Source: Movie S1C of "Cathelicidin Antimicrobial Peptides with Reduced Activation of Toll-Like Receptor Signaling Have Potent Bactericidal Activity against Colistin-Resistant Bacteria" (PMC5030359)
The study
The authors compare cathelicidins, short peptides of animal innate immunity, and modified versions of them, for their effects on bacteria, on human cells and on Toll-like receptor signalling. SMAP-29D is a variant of the sheep peptide SMAP-29 in which a tyrosine is replaced by leucine.

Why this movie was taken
It belongs to a set of time-lapse flow-cell movies of the bacterium Vibrio vulnificus (curved rods), which includes cells in LB medium alone and cells given ampicillin. Here SMAP-29D is flowed in to a final 2 µM. Cells sit in a microfluidic bacterial plate (CellAsic B04A) at 30°C on an inverted microscope; the methods list a 100x phase-contrast objective. Single panel. The caption says fluorescein-labelled peptide is green and DNA stained with DAPI is blue, but the two frames checked are greyscale phase contrast with no visible colour. No clock or scale bar is visible in those frames, and the frame interval and exact moment of peptide arrival are not given.

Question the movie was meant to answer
What, if anything, happens to the growth and appearance of the cells over time when the peptide is flowed in?

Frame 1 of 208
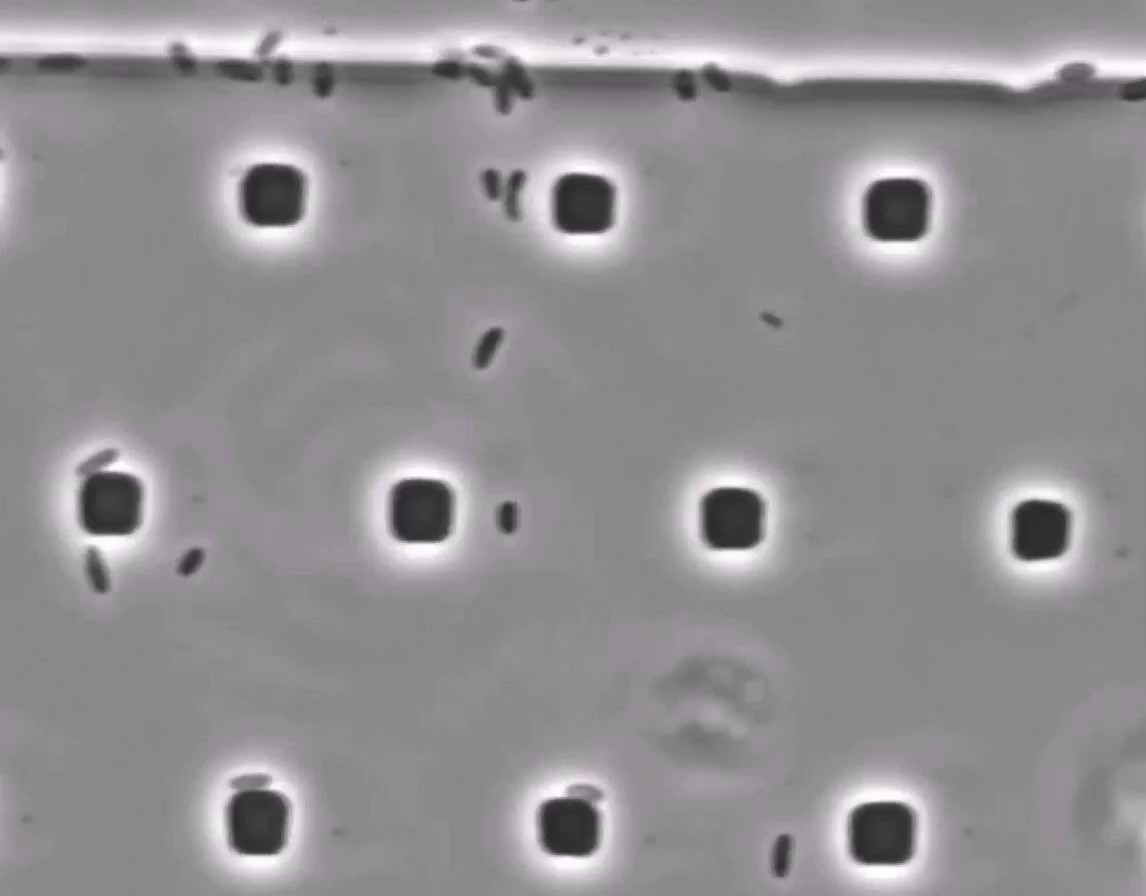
These are single cells of Vibrio vulnificus, a Gram-negative curved rod. Each has a cytoplasm dense with protein, ribosomes and DNA, enclosed by an inner membrane, a thin peptidoglycan wall and an outer membrane faced with negatively charged lipopolysaccharide. In rich medium such rods normally insert new wall and membrane along their length, elongate, then constrict at mid-cell and divide, so a healthy population should grow into microcolonies.

The experiment challenges that envelope. SMAP-29-type peptides are cationic and fold into amphipathic helices; in other work they bind lipopolysaccharide and disrupt membranes. If SMAP-29D does so here, growth should stop and cells may lose contents, becoming paler in phase contrast, whereas ampicillin instead blocks wall synthesis.

At this point the bacteria are sparse, mostly single or in small groups, with a cluster along the chamber edge and others resting by the support posts. Most in the open are compact, smooth and phase-dark, as expected of rods that still hold dense cytoplasm; none is obviously swollen or burst. The paler rods touching posts sit in the posts' bright halos, so their pallor need not mean leakage. One frame cannot show whether they are growing, or whether peptide has already arrived.

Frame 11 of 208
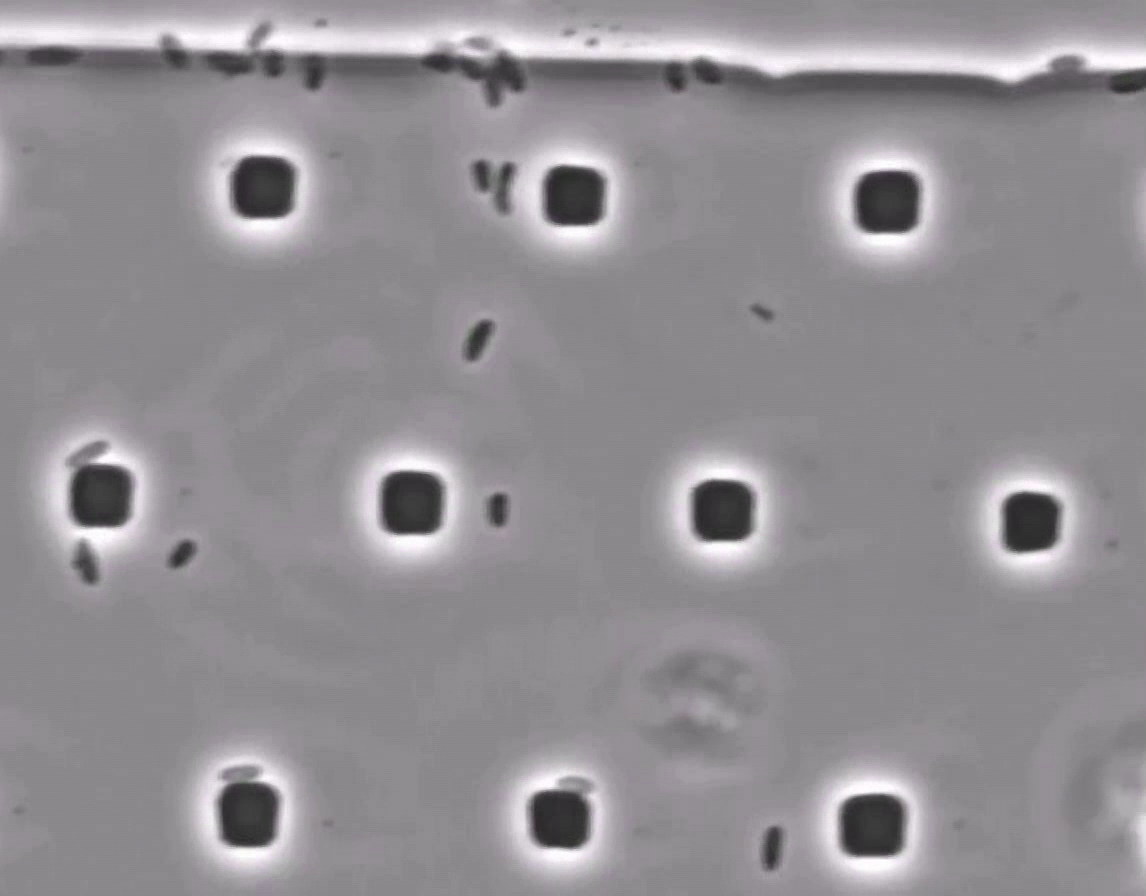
Two separated cells begin to lose their smooth outline at the very end of this interval. The rod just below the left-hand post was an even spindle through frame 10, then shows a small bump on its flank in frame 11, and a rod lying along the chamber edge shows a slight swelling on its underside in the same frame. An envelope giving way locally could start like this, and a shared start would fit something dissolved reaching both cells, but the change is so new that it needs to persist before it counts.

The other bacteria show no clear growth. None divides, no group gains a member, and the lengths of the isolated rods vary by only a few percent, no more than a small pale body that does not look like a growing cell. Cells and posts shift together, so this is stage drift rather than swimming; the rods are probably held lightly by the chamber. Most stay phase-dark and so still hold dense cytoplasm.

The lack of growth cannot yet be credited to SMAP-29D, because the frame interval is unknown and the peptide may only now be arriving.

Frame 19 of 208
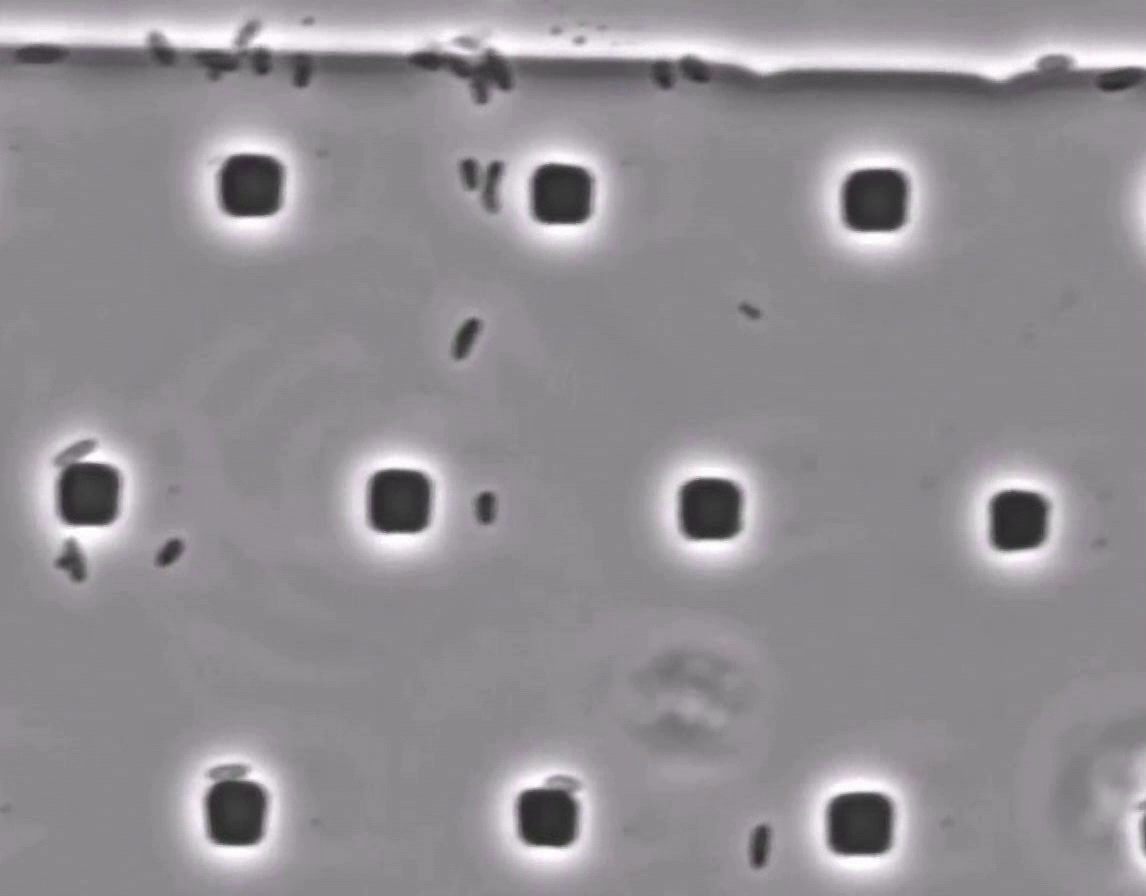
The envelope of the rod below the left-hand post is now bulging out on one flank: the bump seen at frame 11 grows until about frame 17 into a distinct side lobe, enlarging the cell's outline by about 13% while its long axis does not lengthen. On the chamber edge, the slight swelling on a second rod grows over the same frames into a small knob.

Two distant cells putting out lobes together, from flanks that were smooth before, makes membrane blebs the best reading, formed where the wall has weakened and turgor pushes membrane and cytoplasm through. A companion movie of labelled SMAP-29D and DNA shows a rod whose DNA gathers into a similar round lobe on its side. In Vibrio cholerae, a related cathelicidin makes such blebs at sites of active wall turnover (PMC6737244). A small passing cell or debris sticking to each rod is less likely, since the lobes enlarge in steps. This could mark the peptide's arrival, though no signal here reports it.

The isolated rods stay phase-dark and neither elongate nor burst.

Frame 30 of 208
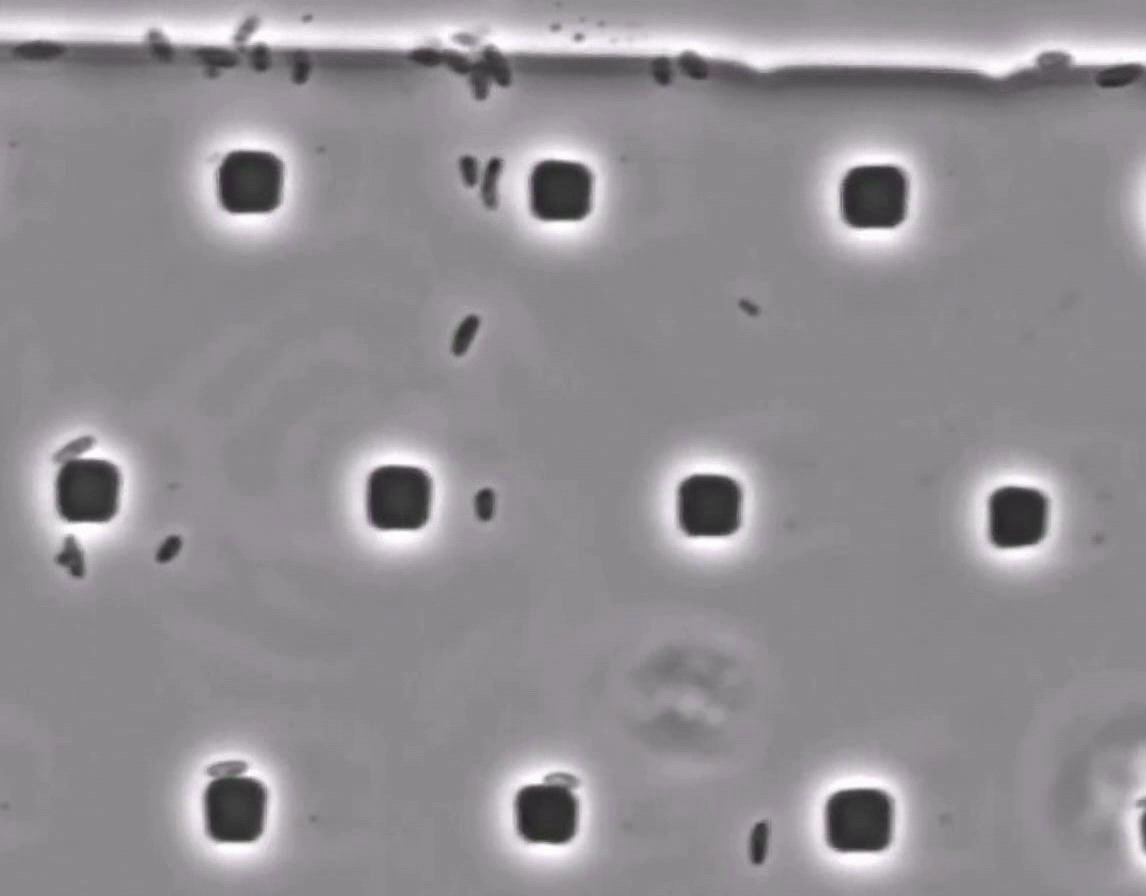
The two lobes have stopped growing. The lobe on the cell below the left-hand post holds its size and angle, and the chamber-edge projection is now a rounded knob on a narrower neck, as expected of a membrane-bound bleb. A bleb need not keep swelling or burst: once cytoplasm has been pushed out and turgor has fallen, the driving pressure is gone, and blebs made by a related cathelicidin on Vibrio cholerae stayed stable for a day (PMC6737244).

The rod lying against the lower left post, fairly even at the start, is becoming uneven inside, with a darker rim around a paler middle. Its contents may be condensing or partly leaving, though the post's halo makes it hard to read.

The isolated rods keep their length, none divides, and all stay phase-dark. Retained density does not prove that these cells are healthy: a peptide could make small membrane lesions that leak ions and collapse the energy supply while proteins and ribosomes stay inside.

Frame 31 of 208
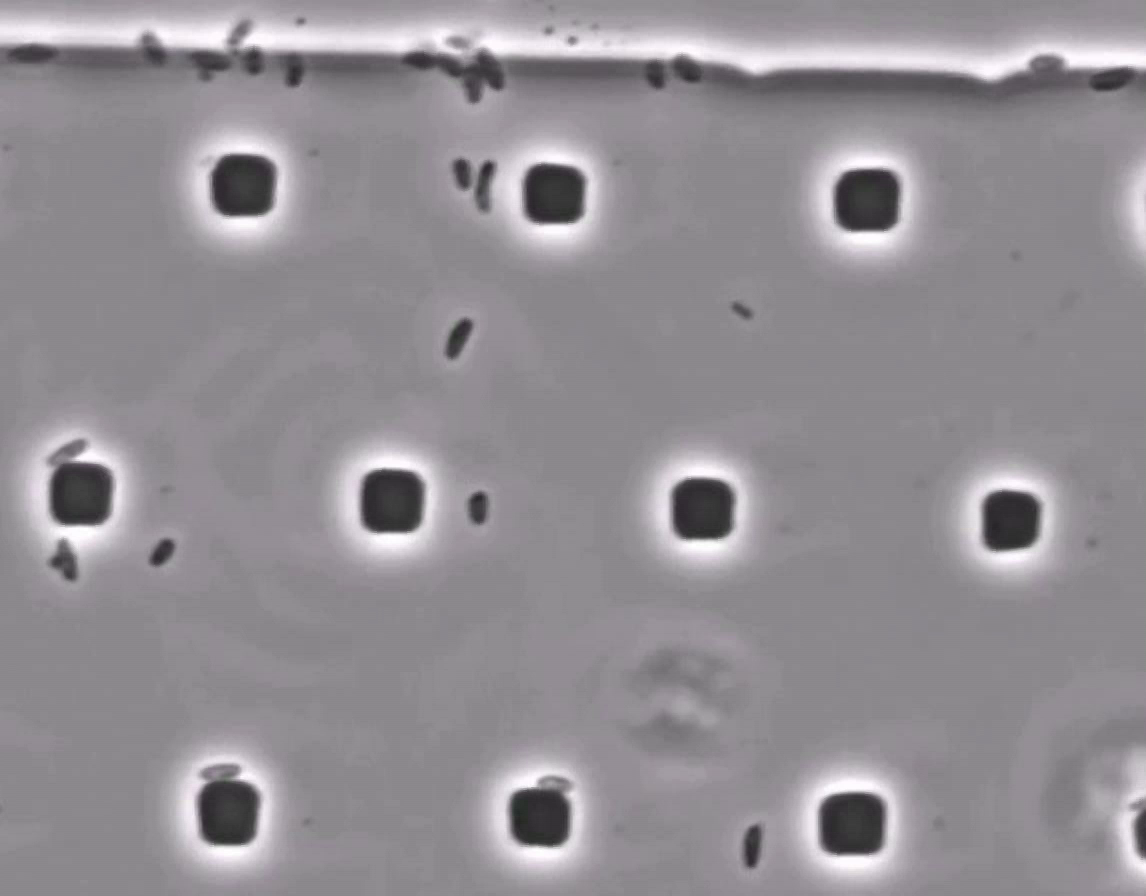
The bacteria did not visibly change across this single frame step. Every rod that can be followed, including the pair beside the upper post and the isolated cells in the open, keeps its length, outline and phase-dark interior. No cell has divided or abruptly lost its dense cytoplasm, and the lobed cell below the left-hand post is the same shape as before. Cells and posts shift by the same amount, so the rods remain held in place and the movement is the stage's.

One step is too short to test for slow elongation or gradual leakage, so it adds little to the case for peptide arrest. It rules out only sudden lysis of the visible rods at this moment.

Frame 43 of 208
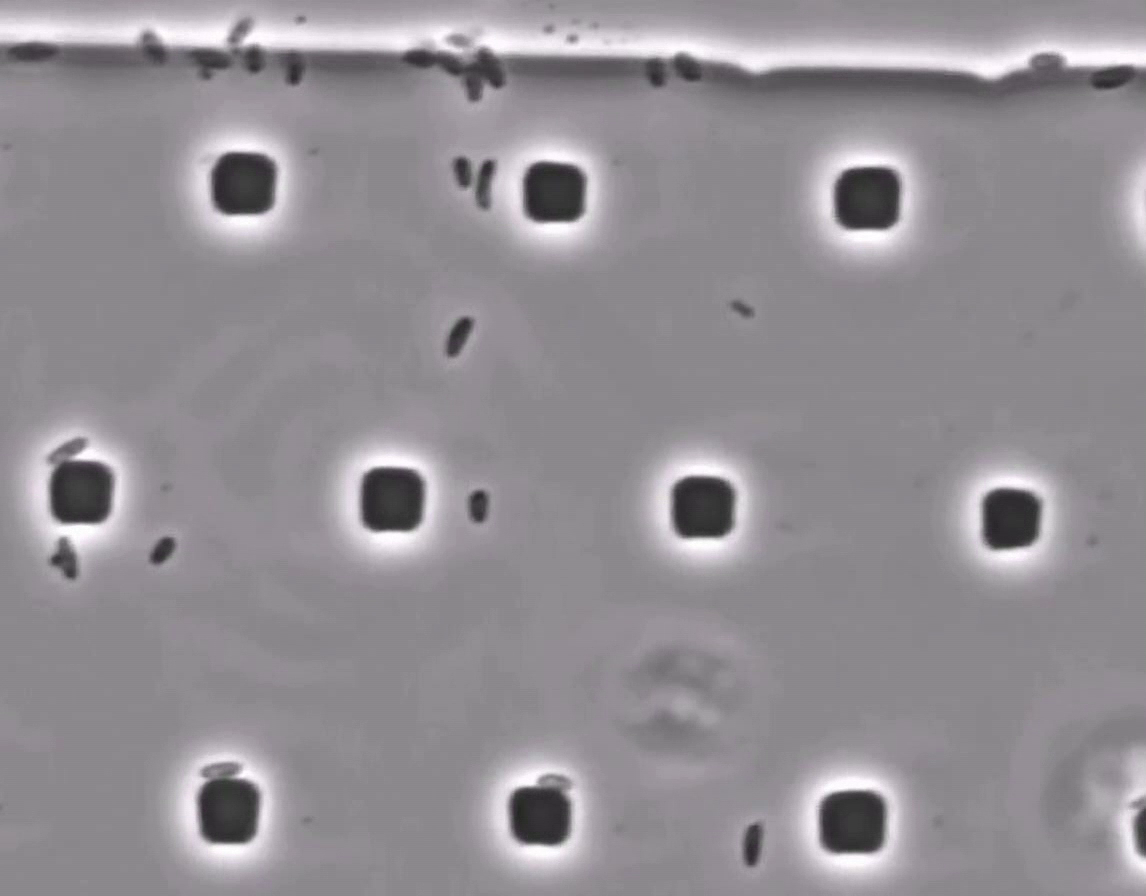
The bacteria still do not grow, and one of the free cells is beginning to change inside. The short cell next to the middle-row post, even until now, shows a paler middle between darker ends, while the field background is no more uneven. Part of its cytoplasm may be condensing or leaving. The rods in the open have if anything become very slightly shorter, by 1 to 2%, which is close to the limit of what can be followed. None constricts or divides, and the lobed cell keeps its shape while its lobe becomes darker, as if dense contents now fill it.

In the companion movie of cells in LB alone, rods elongate at once and most of those followed have constricted or divided within about nine frames, so this strain and this kind of chamber support growth. The standstill here after 43 frames therefore favours inhibition, but only if the two movies were taken at comparable intervals, which is not stated. Arrest together with side lobes fits peptide that has permeabilized the envelope and weakened the wall locally, without ghosting the cells.

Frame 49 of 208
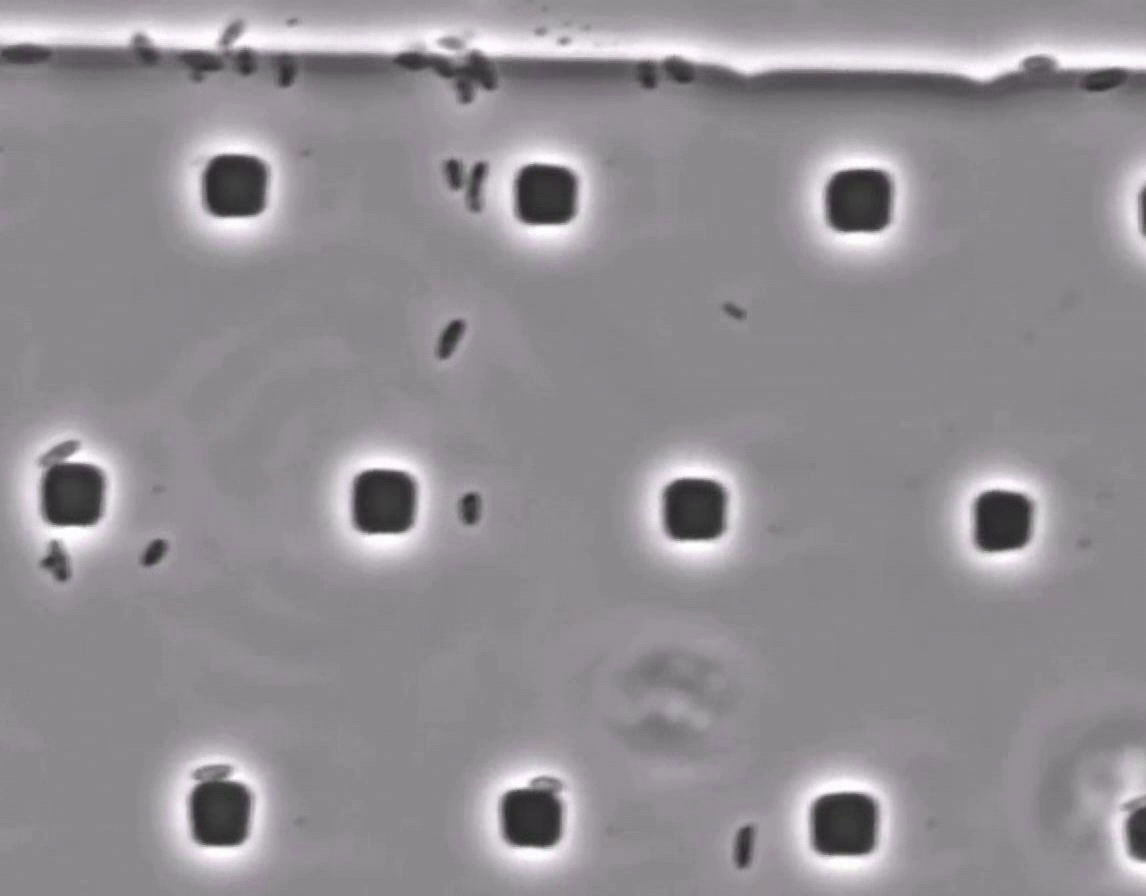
The bacteria are shrinking slightly as well as becoming less uniform inside. The isolated rods in the open are now about 2 to 4% shorter than around frame 30, all in the same direction, whereas the posts keep their size and a small pale body does not shorten. The short cell next to the middle-row post keeps its paler patches between darker parts, and the rod against the lower left post stays uneven. A shared focus change would be expected to alter the posts as well, so a real change in the cells is the better reading.

Shortening with patchy contents is what a leaking inner membrane would produce: osmolytes escape, turgor falls, the stretched wall relaxes, and protein and DNA clump or pull away from the wall. In Vibrio cholerae treated with a related cathelicidin, dying cells shorten by 10 to 20%, attributed to loss of turgor (PMC6737244). Here that cause is inferred, since nothing reports permeability.

No cell has burst or become a pale ghost, and the lobed cell keeps its side projection without enlargement.

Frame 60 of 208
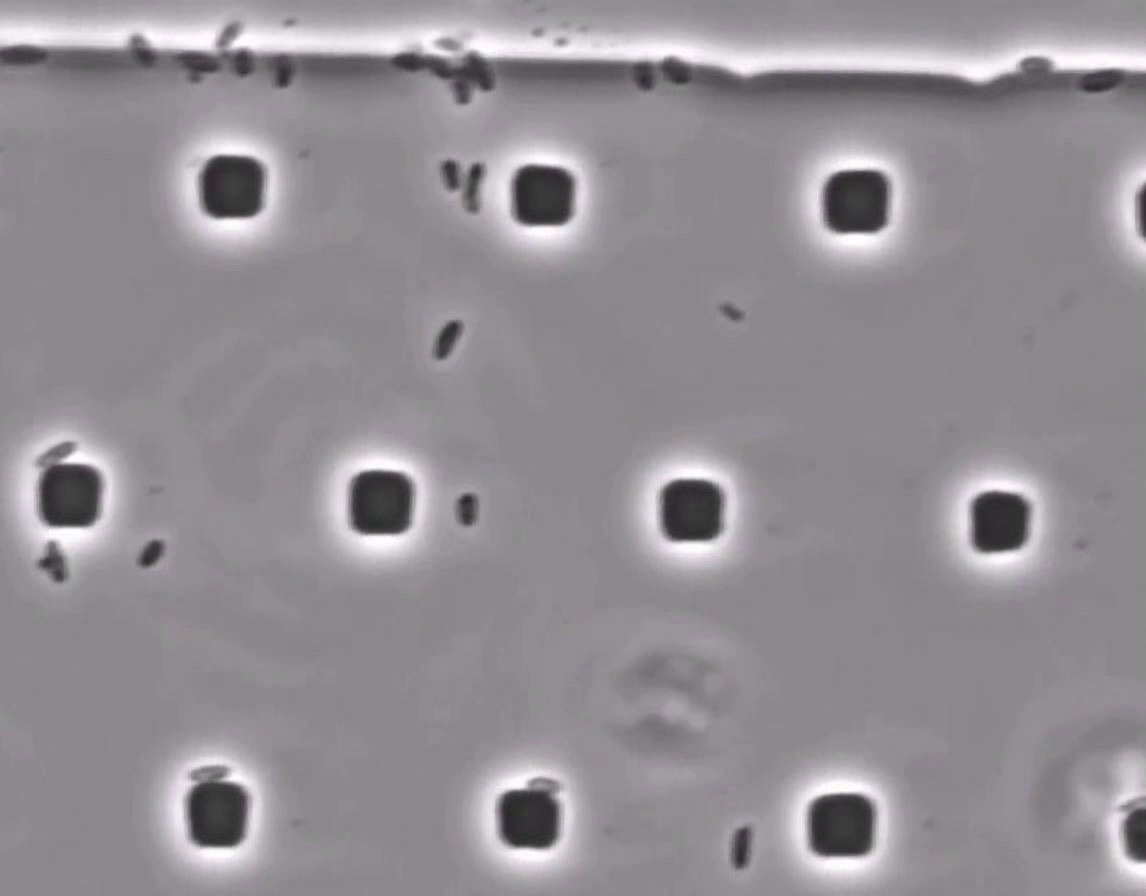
The bacteria did not visibly change over this interval: the rods in the open keep their length and outline, none divides or bursts, and the lobed cell below the left-hand post holds its shape.

The uneven interiors noted earlier persist without clearly progressing. The pair beside the upper post and the short cell next to the middle-row post still have paler patches between dark ones, which makes momentary focus flicker a weaker explanation, though a lasting focus offset or compression remains possible. If the patches are real, the cytoplasm has settled into a stable, non-uniform state. Continuing leakage of protein and ribosomes should make whole cells steadily paler, and that is not seen, so any permeability is probably limited to small solutes or has already run its course. A living cell would be expected to remodel such patches as it grows, so their fixity fits inactive cells, but it does not show that SMAP-29D inactivated them.

